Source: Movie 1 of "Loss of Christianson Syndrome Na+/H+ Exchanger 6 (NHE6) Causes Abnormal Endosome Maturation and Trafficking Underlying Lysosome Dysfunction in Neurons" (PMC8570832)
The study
The authors compare cultured hippocampal neurons from newborn wild-type and NHE6-null male mice, and ask how losing NHE6 affects endosomes and lysosomes, including the traffic of late endosomes/multivesicular bodies.

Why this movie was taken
It illustrates the live assay used to look for multivesicular bodies meeting the plasma membrane and releasing exosomes. Neurons were transfected with CD63-pHluorin (a pH-sensitive green tag on a protein of multivesicular bodies and exosomes, dim in acidic compartments and bright at neutral pH) and with mCherry to find transfected cells. They were filmed at 14 days in vitro by ring-TIRF, which lights only a thin layer at the coverslip. This is one small greyscale field, presumably the CD63-pHluorin channel; genotype and treatment are not stated. Recordings were made at 2 frames per second for 5 min; this clip has 17 frames, with no printed clock, so its exact timing is unsure. Scale bar 1 µm (field about 8 µm wide).

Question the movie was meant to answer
Does the CD63-pHluorin signal at the cell surface change during the clip, and if so when, where and how?

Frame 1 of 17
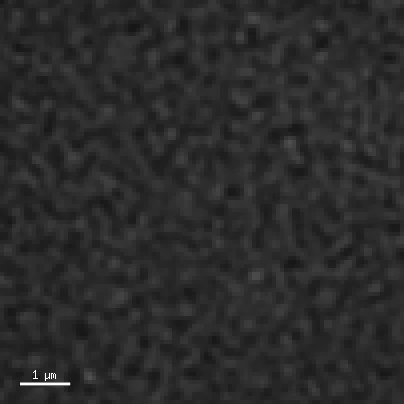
The system is the underside of a cultured hippocampal neuron, where multivesicular bodies can meet the plasma membrane. These late endosomes bud small vesicles into their own lumen, and the tetraspanin CD63 is enriched in those vesicles. Proton pumps acidify the lumen, while exchangers such as NHE6 let protons leak out, mainly from earlier endosomes, so losing NHE6 is expected to over-acidify the pathway. A multivesicular body then either delivers its cargo to a lysosome or fuses with the plasma membrane and releases the vesicles as exosomes. With pHluorin facing the lumen, acid quenches CD63-pHluorin inside the organelle. A fusion pore would let protons escape to the neutral medium within a fraction of a second, and the tag would light up at that spot. The assay asks whether and where this happens.

At this moment the membrane is quiet. No CD63-pHluorin spot stands out from the grainy background, and the slightly brighter specks, including those in the enlarged region, are no stronger than the noise. Any multivesicular bodies nearby are therefore probably still sealed and acidic, or lie too deep for TIRF; the darkness cannot separate these, nor show that a docked organelle is present. Little CD63 seems to be concentrated at the surface here.

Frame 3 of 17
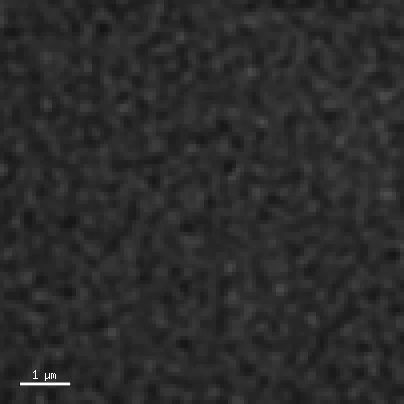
The neuron's surface stays quiet: no multivesicular body has visibly opened to the outside over this interval. The faint CD63-pHluorin specks change place from frame to frame, and even the strongest, near the middle of the field, does not persist as a distinct spot. A fused organelle would probably behave differently, because CD63 newly exposed to neutral medium should stay bright at one site until it spreads through the membrane, is released on exosomes, or is taken back and re-acidified. In other cells these steps usually take seconds or longer, though a very brief, weak opening could hide in this noise.

This steady darkness gives a baseline for judging any later rise. It also argues against a bright, neutral CD63 compartment having drifted into the thin illuminated layer, but it still cannot show whether an acidic, quenched organelle is already waiting beneath the membrane.

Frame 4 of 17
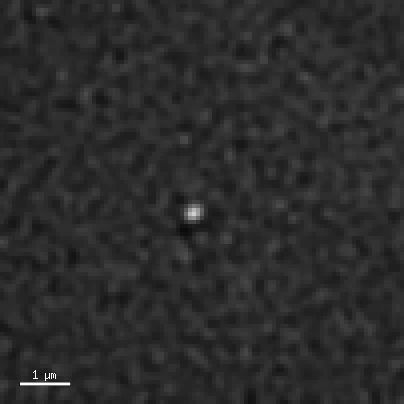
A multivesicular body has probably just fused with the neuron's plasma membrane. CD63-pHluorin lights up as one compact spot near the middle of the field, far above the noise, where the previous frame showed no distinct signal. The rise took no more than one frame interval, about half a second if the clip keeps the recording rate. That suits a fusion pore opening: protons escape, the lumen becomes neutral, and CD63 already packed inside loses its quenching almost at once. Gradual delivery of new CD63 should be slower.

The spot is about 0.25 µm wide at half its height, close to the resolution limit, so the tag is still concentrated at the site, with no visible spread into the surrounding membrane. The organelle's true size and exosome release cannot be read from this. A neutral CD63 carrier moving quickly into the TIRF layer, or a brief flash, remains possible; persistence at this site would favour fusion. A faint speck about 0.8 µm away lies where the strongest speck of frame 2 was, before the event, so it need not be cargo from this organelle. The rest of the membrane stays quiet, making this a local event.

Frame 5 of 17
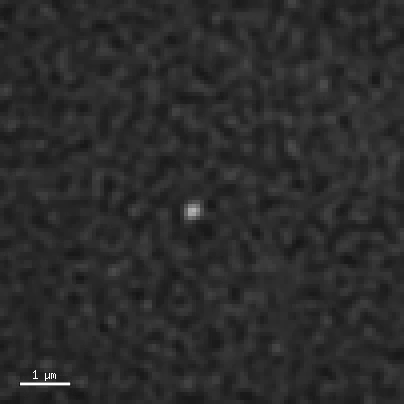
The opened compartment still holds its CD63 at the fusion site. The CD63-pHluorin spot persists in the same place, to within a pixel or so, which makes a one-frame flash unlikely and strengthens the case for fusion. A neutral carrier that arrived and then stopped there is less likely but not excluded.

The tag is evidently still at near-neutral pH, so the organelle has not resealed and fully re-acidified. The spot's peak is slightly dimmer, but one such step could be noise, bleaching or a little CD63 leaving. No halo appears around it. Tetraspanins free in a membrane typically spread several tenths of a micrometre in half a second, so much of this CD63 is probably confined: on intraluminal vesicles not yet dispersed, behind a narrow pore, or in a clustered patch. The frames cannot separate these. The surrounding membrane remains quiet.

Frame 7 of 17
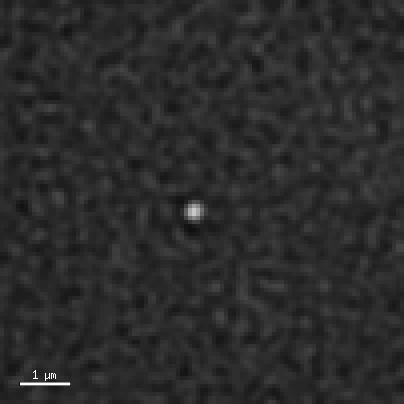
The fused organelle still holds its CD63 in one place, about a second and a half after it opened if the clip keeps the recording rate. The CD63-pHluorin spot stays in all three frames, with no directed movement and no widening. Its peak is now slightly brighter than in frame 5, so the small dimming noted there was probably noise rather than CD63 leaving.

CD63 entering the plasma membrane freely should by now have spread over more than half a micrometre and dimmed the centre, so confinement looks more likely, although a dark, filter-like rim around the spot could mask a weak halo. The steady signal also shows no sign of re-acidification. That does not prove an open pore, because an organelle that had just resealed could still look this bright: estimates for recycled synaptic vesicles run from under a second to more than ten (PMC4117485). Exosomes still held at the site would also fit. No second bright site has opened. The faint speck of frame 6 lies within about 0.2 µm of those in frames 2 and 4, so a weak CD63 structure may sit there independently of the fusion.

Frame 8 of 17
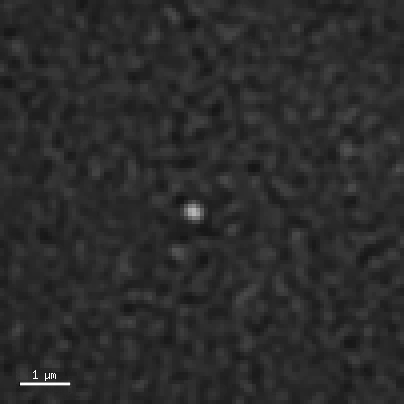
The fused organelle still holds its CD63 at the fusion site, now about two seconds after opening if the clip keeps the recording rate. The CD63-pHluorin spot has not moved. Its peak is slightly dimmer than in frame 7, but the drop resembles the earlier one that reversed, so it is not yet evidence of CD63 loss or re-acidification. The spot's outline changes by no more than about a pixel, too little to count as spreading.

This longer plateau makes a brief, complete discharge of the CD63 cargo less likely. Part of the cargo could still have left early, within the first frame. What remains is probably on exosomes stuck at the site or in membrane that has not mixed with the surface, and the tag there remains largely unquenched. The faint speck about 0.8 µm away is now the strongest signal outside the spot, about five times the noise, and sits where specks appeared in frames 2, 4 and 6. It is probably a real, weak, flickering CD63 structure. Because it was seen before the fusion, it is not good evidence for released or spreading cargo.

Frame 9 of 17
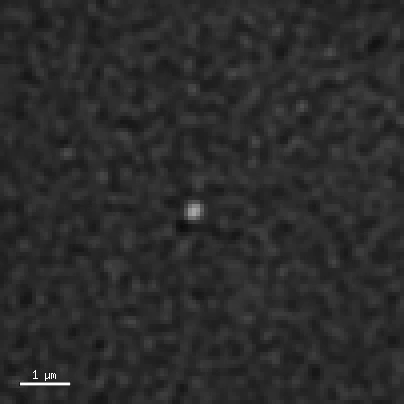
The fused organelle still holds most of its visible CD63 at the fusion site, about two and a half seconds after opening if the clip keeps the recording rate. The CD63-pHluorin spot has not moved or widened, but its peak is slightly dimmer for a second frame in a row. This could be the first hint of a slow decline, through CD63 leaking into the plasma membrane, a few exosomes leaving, bleaching, or early re-acidification in a resealed organelle. Each step is still small enough to be noise, so a further drop is needed before calling it a decline.

The faint structure about 0.8 µm away has sunk almost into the noise, in keeping with its earlier flicker, and gives no support for released or spreading CD63. The surrounding membrane shows no second bright fusion site.

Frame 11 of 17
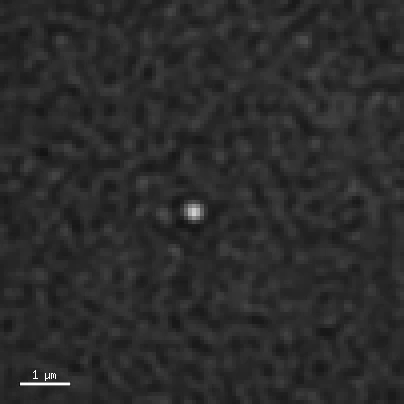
The fused organelle is still holding its CD63, and holding it unquenched, about three and a half seconds after opening if the clip keeps the recording rate. The CD63-pHluorin spot brightens over the last two frames without moving or widening, so the slow decline suggested at frame 9 is not supported: neither net cargo loss nor progressive re-acidification has set in.

The recovery is modest and could be noise. If real, it might reflect more complete neutralisation, or the compartment settling slightly deeper into the TIRF layer as it merges with the membrane. Lasting brightness fits a lumen still open to the medium, or exosomes held at the site, somewhat better than rapid resealing, though slow re-acidification remains possible.

The faint structure about 0.8 µm away shows again in frame 10 and more weakly in frame 11, in the place where it flickered before. It is therefore probably real but small, perhaps a few unquenched CD63 tags in a neighbouring compartment or surface cluster; its presence in frame 2, before the fusion, argues against cargo that spread from this site.

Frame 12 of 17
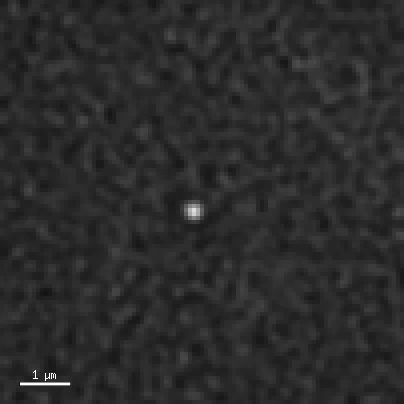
The fused organelle is still holding its CD63 unquenched at the fusion site, about four seconds after opening if the clip keeps the recording rate. The CD63-pHluorin spot has not moved or widened, and its peak matches or slightly exceeds that of frame 11, so the recovery seen there has held, although a real gain cannot be told from noise.

The faint structure about 0.8 µm away has dropped to background. It had flickered in one place since before the fusion, so its fading could mean bleaching of a few tags, quenching or departure, and it gives no sign of CD63 spreading or of exosomes settling nearby.

If the fused organelle had resealed soon after opening, its pumps would probably have begun to dim the tag by now, unless acidification is slow here. A lumen still open to the medium, or exosomes stuck at the site, remains the simpler reading. No second bright site has opened in the surrounding membrane.

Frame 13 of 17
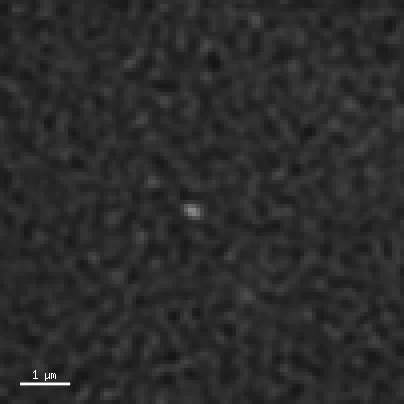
The fused organelle has now lost a large part of its visible CD63 signal, about four and a half seconds after opening if the clip keeps the recording rate. The CD63-pHluorin spot loses nearly half of its peak above background in one frame interval, clearly more than the earlier fluctuations, yet it stays at the same site without widening.

So sudden a fall after a long plateau fits some of the held exosomes detaching, or CD63 escaping its confinement and thinning into the plasma membrane below the noise. An organelle pulling back from the TIRF layer would look similar. Re-acidification after a late resealing also fits a plateau followed by a fall: single synaptic vesicles have been reported to acidify within 0.5–1 s, though other measurements are near 10 s (PMC4117485). Bleaching of many tags should be more gradual. The half-bright image could also be a complete loss that happened partway through one exposure. A faint speck about 1 µm away resembles others across the field, so it does not show released CD63. The next frames must confirm that the loss lasts.

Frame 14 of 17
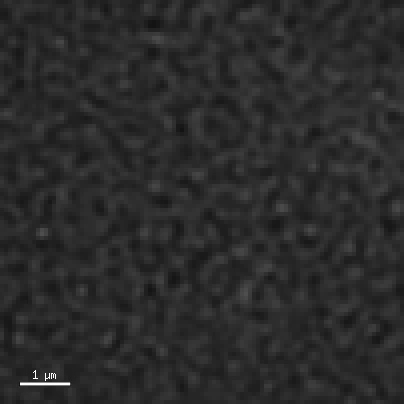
The fusion site has now lost all its detectable CD63, about five seconds after opening if the clip keeps the recording rate. The CD63-pHluorin spot falls to background in one frame interval, so the drop at frame 13 was real, and the loss was complete within about a second after a plateau of about four. Such a visit is short for this reporter: CD63-pHluorin fusion signals in HeLa cells last over 100 s on average, against about 2 s for a membrane protein of transport vesicles (PMC5839777).

A hold followed by a sudden loss suggests that whatever confined the CD63 gave way, with exosomes leaving together or CD63 thinning into the plasma membrane. No halo or moving spot shows which; slow spreading should have left a visible halo, whereas fast spreading could be lost in the filtered background. Re-acidification after late resealing, or withdrawal from the TIRF layer, would look the same. A few tags could also bleach in steps. A faint spot about 2 µm away keeps its place from frame 13, but averaging shows a weaker signal there earlier, so it is not identified as released cargo.

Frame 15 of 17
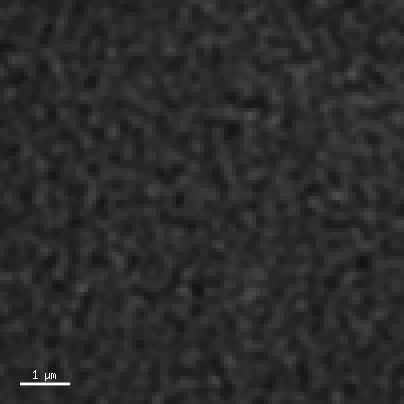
The fusion site is quiet again, and the loss of CD63 from it has lasted for a second frame, about five and a half seconds after opening if the clip keeps the recording rate. The site now matches the grainy background, as it did before the event, and no CD63-pHluorin spot or halo remains around it.

A second dark frame makes a momentary dip, such as brief blinking of a few tags or an organelle bobbing out of the TIRF layer, less likely. It fits cargo that has left or thinned out for good, but an organelle that resealed and re-acidified, or moved deeper into the cell, would look equally dark. CD63 diluted into the plasma membrane could also lie below the noise. The faint spot about 2 µm away keeps its place for a third frame, so it is probably a real, weak patch of unquenched CD63. It is far dimmer than the fused organelle was, and it does not move, so it shows neither departing exosomes nor a clear second fusion.

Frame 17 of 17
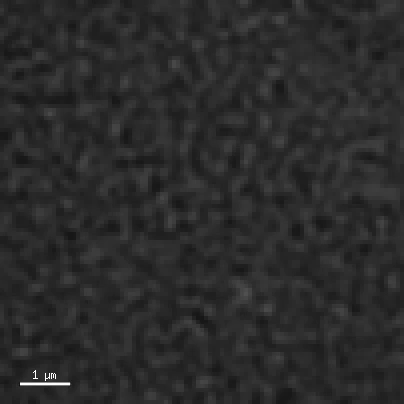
The fusion site stays dark to the end of the clip, about six and a half seconds after opening if the clip keeps the recording rate. Its CD63-pHluorin signal has now been absent for four frames in a row, so the loss is lasting on this timescale and blinking is an unlikely cause. No second site lights up as the first did, but the faint spot about 2 µm away is still there in the last frame, roughly a sixth as bright as the fused organelle was. It is probably a small, stationary patch or compartment with a little unquenched CD63; whether it has really brightened since the start is uncertain.

Overall, one spot of CD63 lit up abruptly, stayed confined for about four seconds, then vanished within about a second. That fits a multivesicular body fusing, holding its cargo, then releasing or dispersing it, but resealing with re-acidification fits too, and exosome departure was never seen. An ammonium pulse, which neutralises acidic organelles, could show whether quenched CD63 remains there. One event of unstated genotype cannot show what NHE6 does.

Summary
In the neuron, multivesicular bodies carry CD63 on their internal vesicles. Their acidity quenches CD63-pHluorin until a fusion pore lets protons escape. Times assume the clip keeps 2 frames per second, with frame 1 at 0 s.

The surface showed no distinct lasting spot in frames 1–3 (0–1 s). By frame 4 (1.5 s), one compact CD63 spot had lit up within a single frame interval, most simply because a multivesicular body fused with the plasma membrane. Through frame 12 (5.5 s), the spot stayed bright and in place without visible spread, so the tag stayed near neutral pH and its CD63 was probably confined. Its peak fell by nearly half at frame 13 (6 s) and reached background at frame 14 (6.5 s). The site stayed dark to frame 17 (8 s), and no second bright site opened.

The confined cargo may have left as exosomes or dispersed in the membrane, but re-acidification after late resealing, or withdrawal from the TIRF layer, fits as well.

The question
Yes, the CD63-pHluorin signal changes, and the movie clearly shows when and where. One spot about 0.25 µm wide at half height, close to the resolution limit, appears near the middle of the field between frames 3 and 4, persists through frame 12, weakens at frame 13 and is gone from frame 14 onward. Elsewhere there are only two faint, stationary structures, barely above the noise: one about 0.8 µm from the site, flickering from frame 2 to frame 11, and one about 2 µm away, clearest in frames 13–17. The first was seen before the event and the second is weakly present in the average of earlier frames, so neither is evidence of released cargo.

How the main signal changes is answered only partly. The abrupt rise and stationary plateau support a multivesicular body opening to neutral medium, but a neutral CD63 carrier arriving and stopping is not excluded. The loss does not reveal its mechanism, and exosomes were not seen leaving. With genotype unstated and one event, the movie says nothing about the effect of NHE6.

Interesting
1. CD63 stays confined for about four seconds (frames 4–12). A narrow pore, a clustered patch or tethered exosomes could hold it. Confidence in the lack of visible spread is fairly high; in the cause, low. Brief acidic medium during the plateau would dim tags open to the outside, and a membrane-impermeant dye would show access; photobleaching part of larger spots would test mobility.

2. CD63 disappears abruptly after the plateau (frames 12–14). The whole event, about five seconds, is far shorter than the average of over 100 s for CD63-pHluorin fusions in HeLa cells (PMC5839777), where exosomes stick to the surface. Held exosomes may have detached together, the pore may have closed, or this may be a smaller CD63 carrier. The timing is clear, the mechanism uncertain. A pH-insensitive second tag with faster filming would separate re-acidification from departure; ammonium should relight a resealed acidic organelle still in the TIRF layer, and bafilomycin should delay dimming by re-acidification.

3. The site shows no lasting CD63 signal above background before or after the event. The organelle might have been docked but quenched, or have arrived just before opening. Confidence in either is low. The same pH-insensitive tag would show arrival, and counting repeat events would show whether sites are reused.

